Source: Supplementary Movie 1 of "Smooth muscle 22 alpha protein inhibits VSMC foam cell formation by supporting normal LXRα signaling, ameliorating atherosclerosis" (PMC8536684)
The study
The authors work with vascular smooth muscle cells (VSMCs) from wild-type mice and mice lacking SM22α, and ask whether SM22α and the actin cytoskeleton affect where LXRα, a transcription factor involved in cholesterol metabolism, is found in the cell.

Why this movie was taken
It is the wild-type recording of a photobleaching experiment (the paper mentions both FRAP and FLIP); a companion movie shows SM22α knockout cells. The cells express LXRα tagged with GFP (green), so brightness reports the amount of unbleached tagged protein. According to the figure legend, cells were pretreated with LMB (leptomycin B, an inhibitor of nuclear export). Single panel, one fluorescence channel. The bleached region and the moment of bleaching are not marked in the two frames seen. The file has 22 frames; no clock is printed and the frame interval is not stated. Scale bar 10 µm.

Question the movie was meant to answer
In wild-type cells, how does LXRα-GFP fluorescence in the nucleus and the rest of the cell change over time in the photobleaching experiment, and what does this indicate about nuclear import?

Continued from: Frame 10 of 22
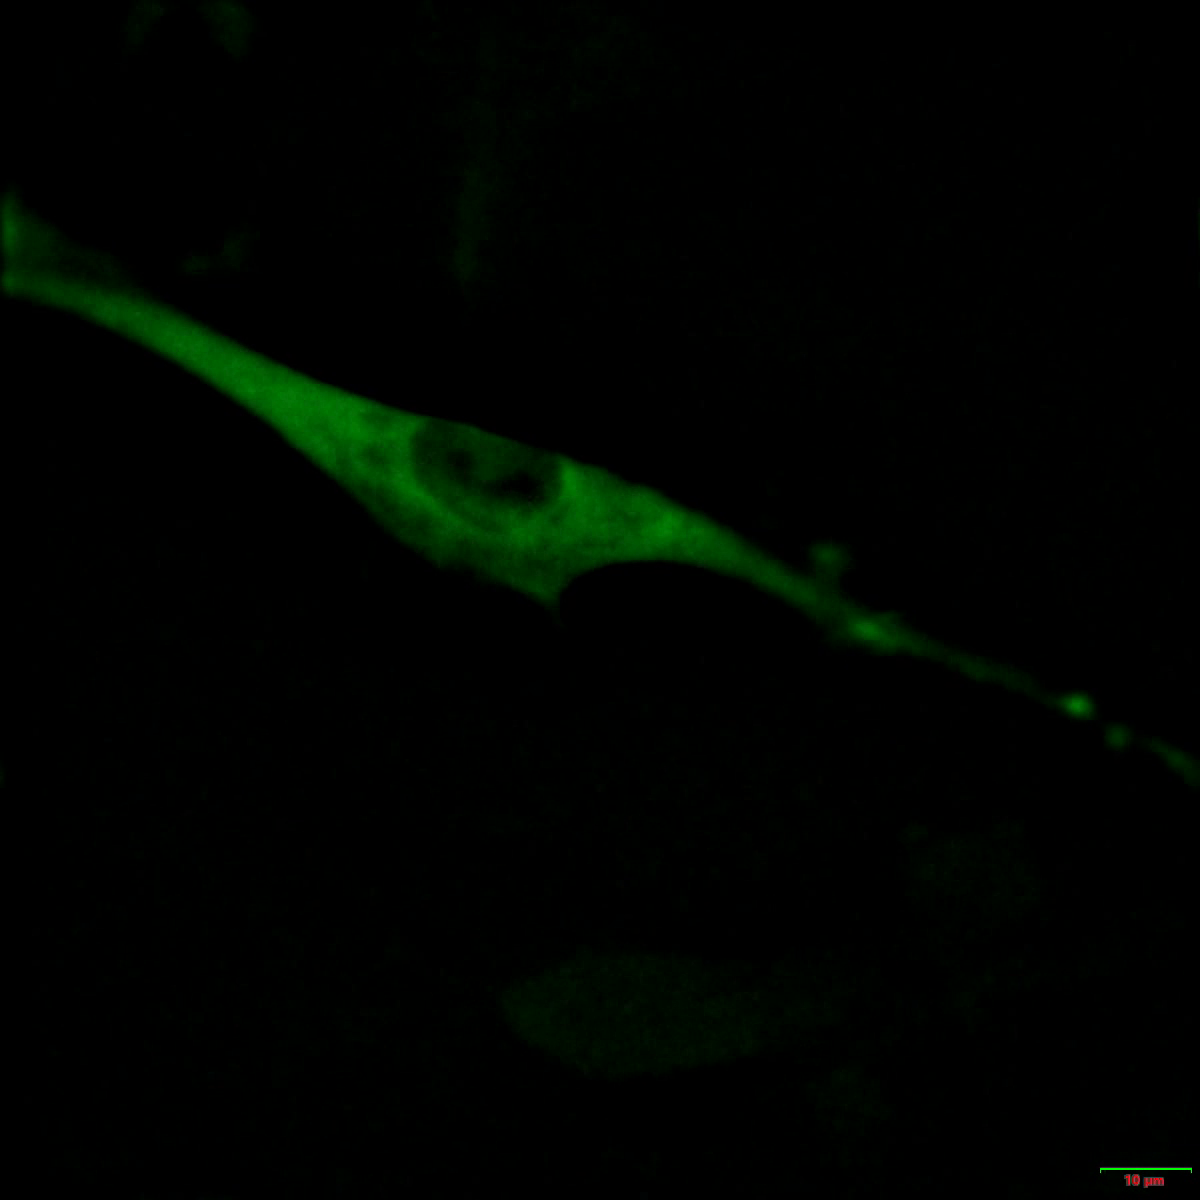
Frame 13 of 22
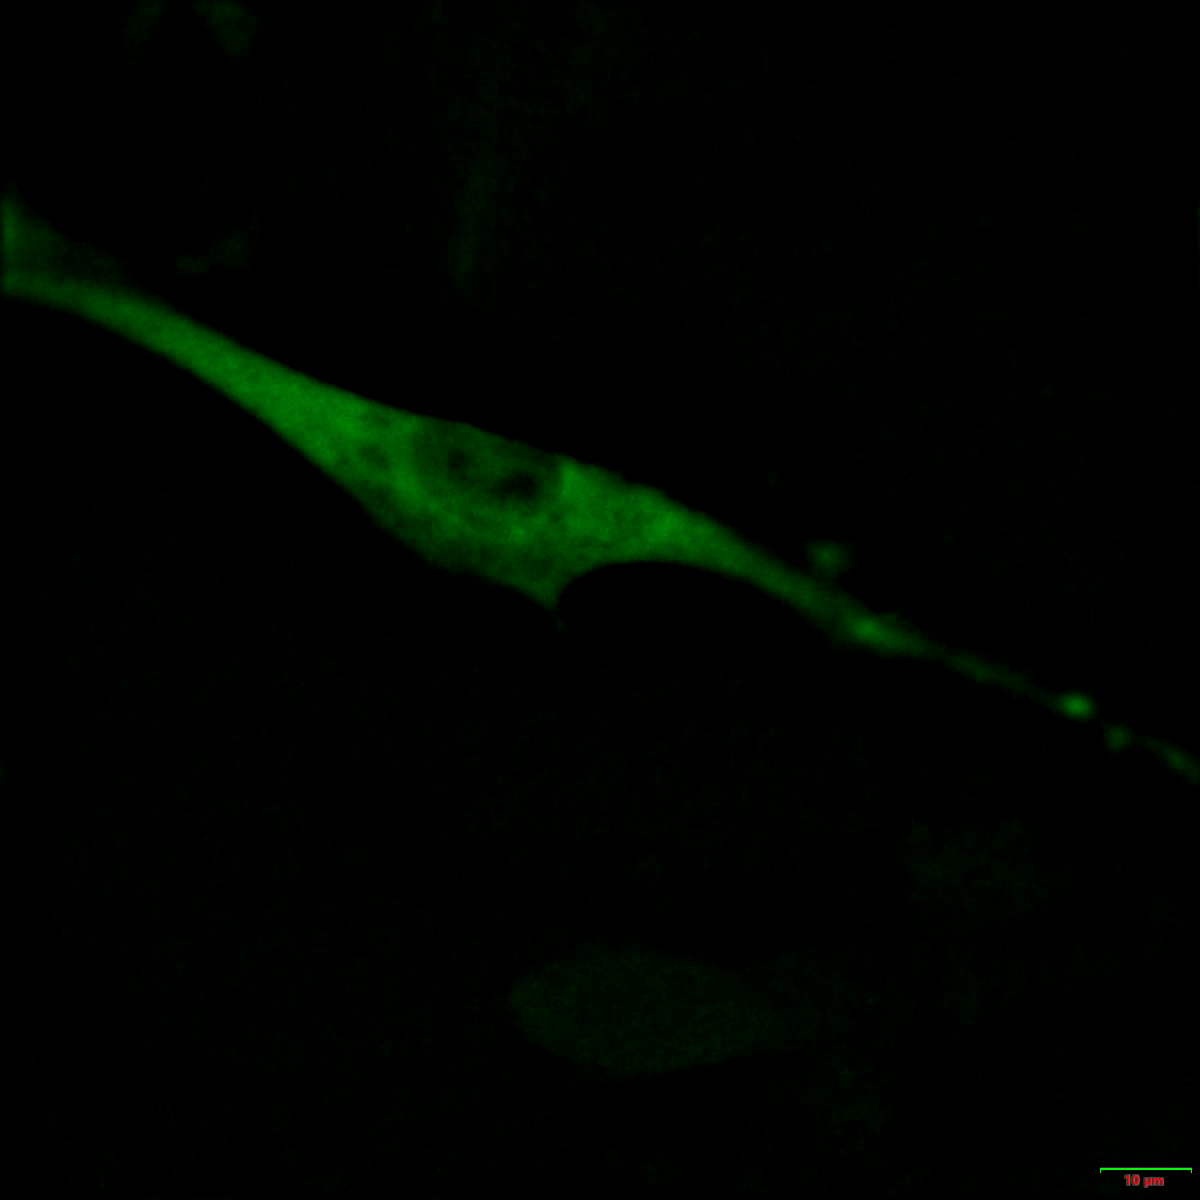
The nucleus is still importing LXRα-GFP, and the gap between it and the cytoplasm is narrowing. The nucleoplasm has brightened again while the cytoplasm shows no comparable rise, so a change in overall brightness can't explain the gain. The nuclear boundary now stands out less, and both nucleoli remain dark as the nucleoplasm fills around them, so the incoming protein is returning to its pre-bleach pattern.

Recovery is far from complete: the nucleus was the brightest compartment before bleaching and is still dimmer than its surroundings. No plateau is evident yet, so an immobile fraction can't be judged.

The fluorescence reports arrivals only. If leptomycin B blocks exit fully, bleached LXRα stays inside and total nuclear LXRα must be rising; if some leaves by a CRM1-independent route, part of this is exchange. The cytoplasm shows no clear matching loss, but the nucleus is small enough that a modest drain could go unnoticed.

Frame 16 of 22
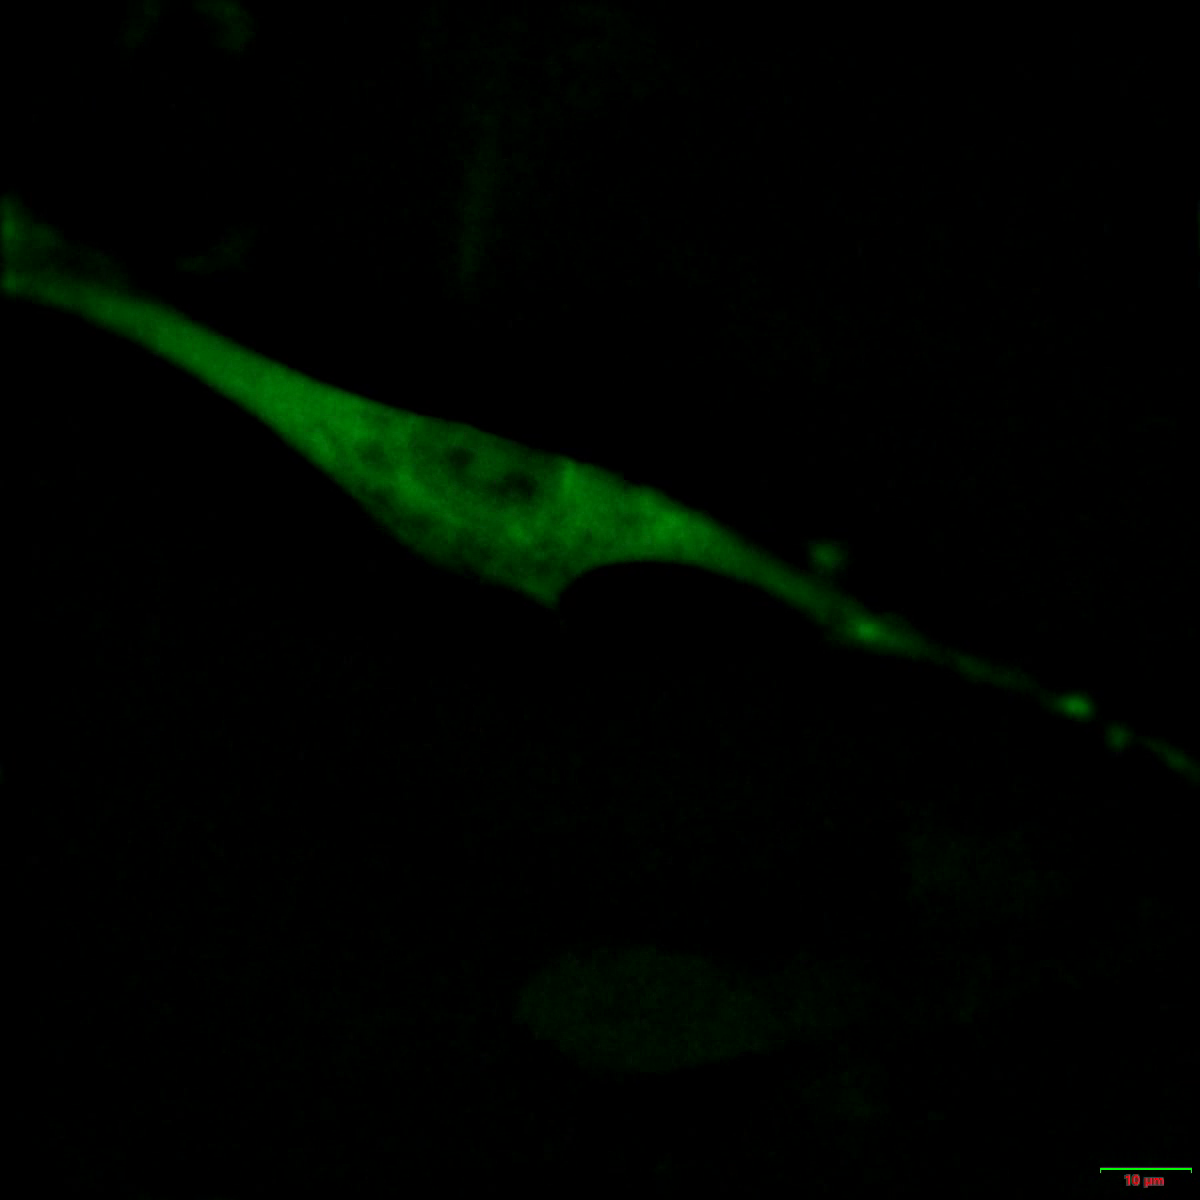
The nucleus continues to take in LXRα-GFP at an unhurried pace, without a clear plateau. The nucleoplasm is now only modestly dimmer than the neighbouring cytoplasm, and its boundary is fading along much of the envelope. Both nucleoli remain excluded and stand out more as the nucleoplasm fills around them, so the arriving protein is still adopting its pre-bleach pattern.

The cytoplasm is marginally dimmer, by about as much fluorescence as the nucleus has gained, so the cell's total is unchanged. Transfer into the nucleus is the simplest explanation. The change is no larger than the flicker between frames, so the match is only suggestive, but there is no sign that imaging is bleaching the cell appreciably.

The approach to parity sets up a useful test. Passive leakage alone would bring the freely diffusing fluorescent protein towards equal concentrations, whereas a nucleus that clearly outshines the cytoplasm, as before the bleach, would imply active import or nuclear retention. The nucleus has not reached that point. The slow rise still fits limiting entry or release, but does not distinguish between them.

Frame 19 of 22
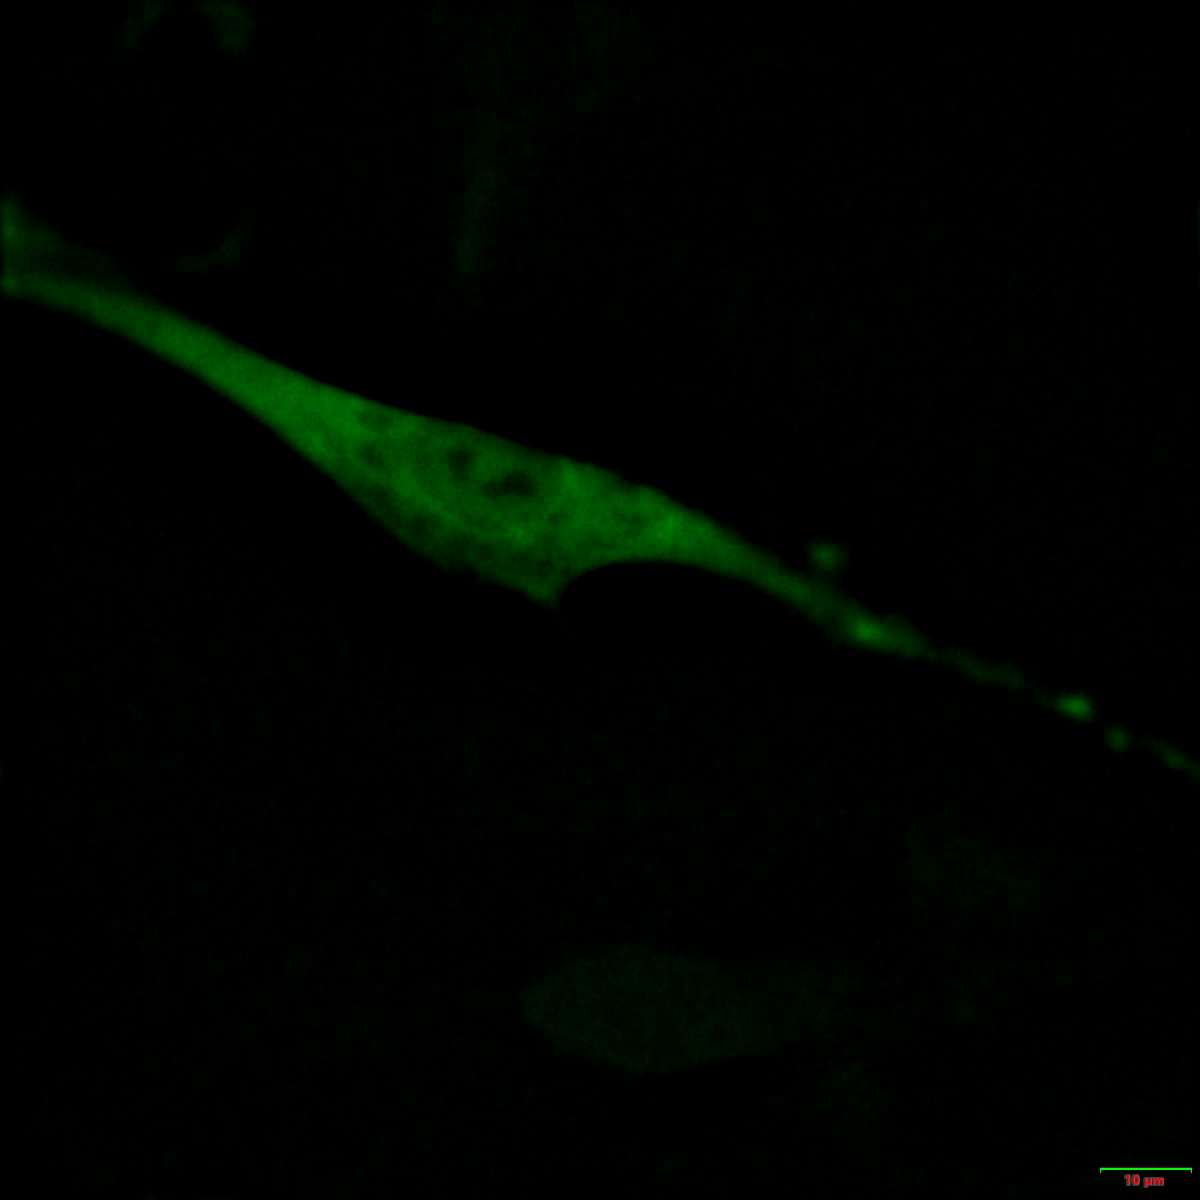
The nucleus is approaching parity with its surroundings as LXRα-GFP continues to accumulate relative to the cytoplasm. The nucleoplasm now nearly matches the perinuclear cytoplasm, and the envelope is hard to trace along much of its length, while both nucleoli remain clearly excluded. The absolute nuclear gain looks small, but this frame is dimmer throughout, including the neighbouring cell, probably from flicker. Flicker lowers both compartments together and leaves their ratio unchanged, yet the nucleus has risen from about 0.7 to 0.8 of the cytoplasm around it, so net entry of fluorescent protein has continued.

Parity with the cytoplasm right beside the nucleus probably overstates recovery, because organelles take up part of the perinuclear volume and lower its average signal. The cytoplasm at the process bases, with fewer dark patches, still outshines the nucleus. Fluorescent LXRα has therefore not regained its pre-bleach nuclear enrichment. Entry is slowing slightly as the gap closes, but no plateau has appeared, so an immobile fraction remains unproven.

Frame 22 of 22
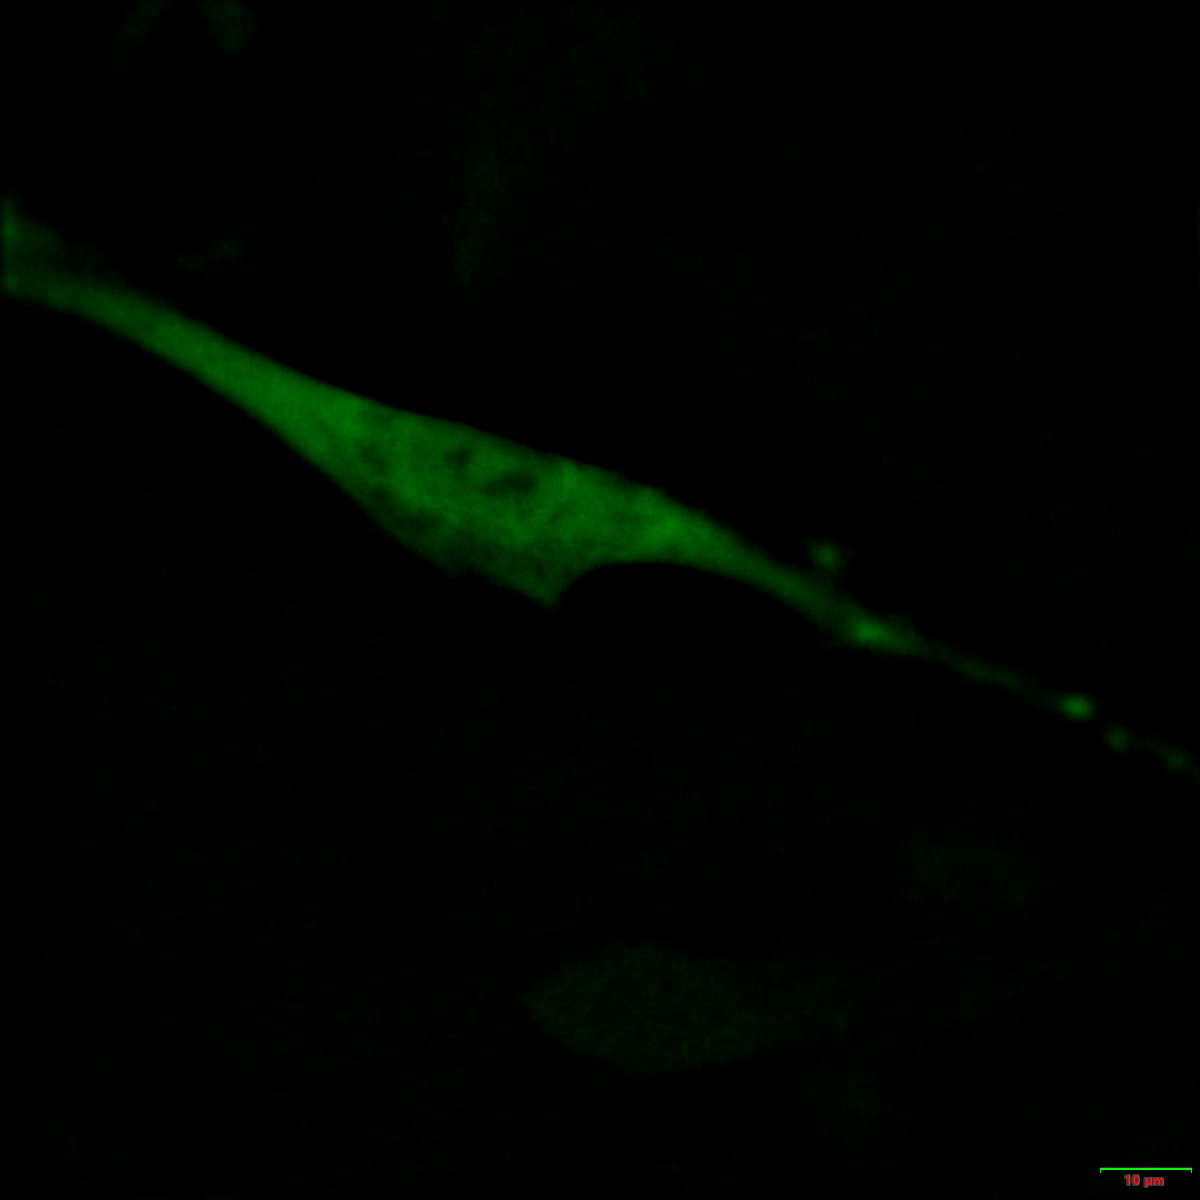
The nucleus is still gaining LXRα-GFP as the recording ends. Since the previous note the nucleoplasm has brightened by roughly a tenth while the cytoplasm as a whole has not, so flicker cannot explain the rise. The nucleoplasm now slightly outshines the organelle-rich cytoplasm beside it but remains dimmer than the cytoplasm toward the process bases. The envelope is barely traceable and both nucleoli still exclude the protein. Their slightly softer outlines more likely reflect a small focus change than LXRα entering them.

Entry has slowed only modestly since the bleach and has reached no plateau, so the recording stops before an end point or an immobile fraction can be judged. The cell's total fluorescence, and that of the neighbour, have stayed nearly constant since soon after the bleach, so imaging bleaching is small and the slow cytoplasmic decline is mostly LXRα moving into the nucleus. The bleach also destroyed about half of the cell's fluorescent pool, so full recovery of absolute brightness was never possible.

In this wild-type cell, LXRα moved quickly through the cytoplasm but entered the nucleus slowly, and its ratio to the surrounding cytoplasm regained only about half of its pre-bleach value. Restraint by SM22α and actin could explain this, but only the knockout comparison can test it.

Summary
This wild-type smooth muscle cell keeps LXRα-GFP in both compartments. Its nucleus is brightest, its nucleoli exclude the protein, and a large cytoplasmic pool extends into its processes (frames 1–2). With CRM1 blocked by leptomycin B, nuclear recovery after bleaching should mainly report import. By frame 3 the nucleus is almost dark and the cell has lost about half its fluorescence. The cytoplasmic loss is steepest beside the nucleus and slight at the far ends, probably because mobile cytoplasmic LXRα also crossed the beam. The cytoplasm starts evening out by frame 4, while the nucleus gains only a trace. A nuclear haze is visible over frames 5–7, the nucleoplasm has clearly refilled around the nucleoli by frame 10, and it keeps gaining to the last frame. It reaches near-parity with the perinuclear cytoplasm around frames 19–22, without a plateau. LXRα thus moves readily through the cytoplasm but enters the nucleus slowly, so entry through the pores, or release from a cytoplasmic partner, probably limits it. Times are frame numbers only, because the interval is not stated.

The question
Partly answered. The nuclear signal falls from about 1.8 times that of the surrounding cytoplasm to 0.08 (frames 1–3), then climbs steadily to about 0.9 (frame 22), roughly half of its starting ratio. The nucleus's share of the cell's fluorescence goes from 22% to 2.5% and back to 16%. The cytoplasm dims at the bleach, evens out, then declines slowly while the cell's total and the neighbour's signal stay nearly constant, so the loss is mostly transfer into the nucleus rather than imaging bleaching. This indicates slow, continuing net entry, slowing only modestly by the end. At its size, carrier-mediated import is likely, but ending near parity does not exclude passive leakage. In the companion knockout recording, the nucleus starts dimmer than its cytoplasm and regains about that same ratio. That is compatible with restraint by SM22α, but it is one cell with a different starting distribution, and repeated frames in that file prevent comparing speeds. The movie gives no rate in real time and cannot by itself assign the slowness to SM22α or actin.

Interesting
1. The beads on the thin process stay bright just after the bleach, then fade gradually to about half of their starting brightness, the same fraction as the cytoplasm as a whole (frames 3–22). Their LXRα therefore probably exchanges with the cell body, delayed by distance and narrow necks, and stable binding there is not needed. Bleaching single beads, with a free-GFP control, would show whether any binding adds to the delay.

2. A large cytoplasmic pool persists under leptomycin B, although much of it is mobile (frames 1–4). Transient binding, limited importin capacity or overexpression could explain this; I am moderately confident that stable anchoring does not hold most of it. Cytoplasmic FRAP at different expression levels, with and without latrunculin, plus a CRM1-cargo control for drug efficacy, would test this.

3. One edge of the faint neighbouring cell draws inward by about 9 µm while the bleached cell stays put, and the neighbour brightens as its area shrinks, with its total signal unchanged (frames 1–22). This could be rear retraction during migration, or rounding under stress; confidence in the cause is low because the cell is dim. Longer imaging with a membrane marker, with and without leptomycin B, would show which.

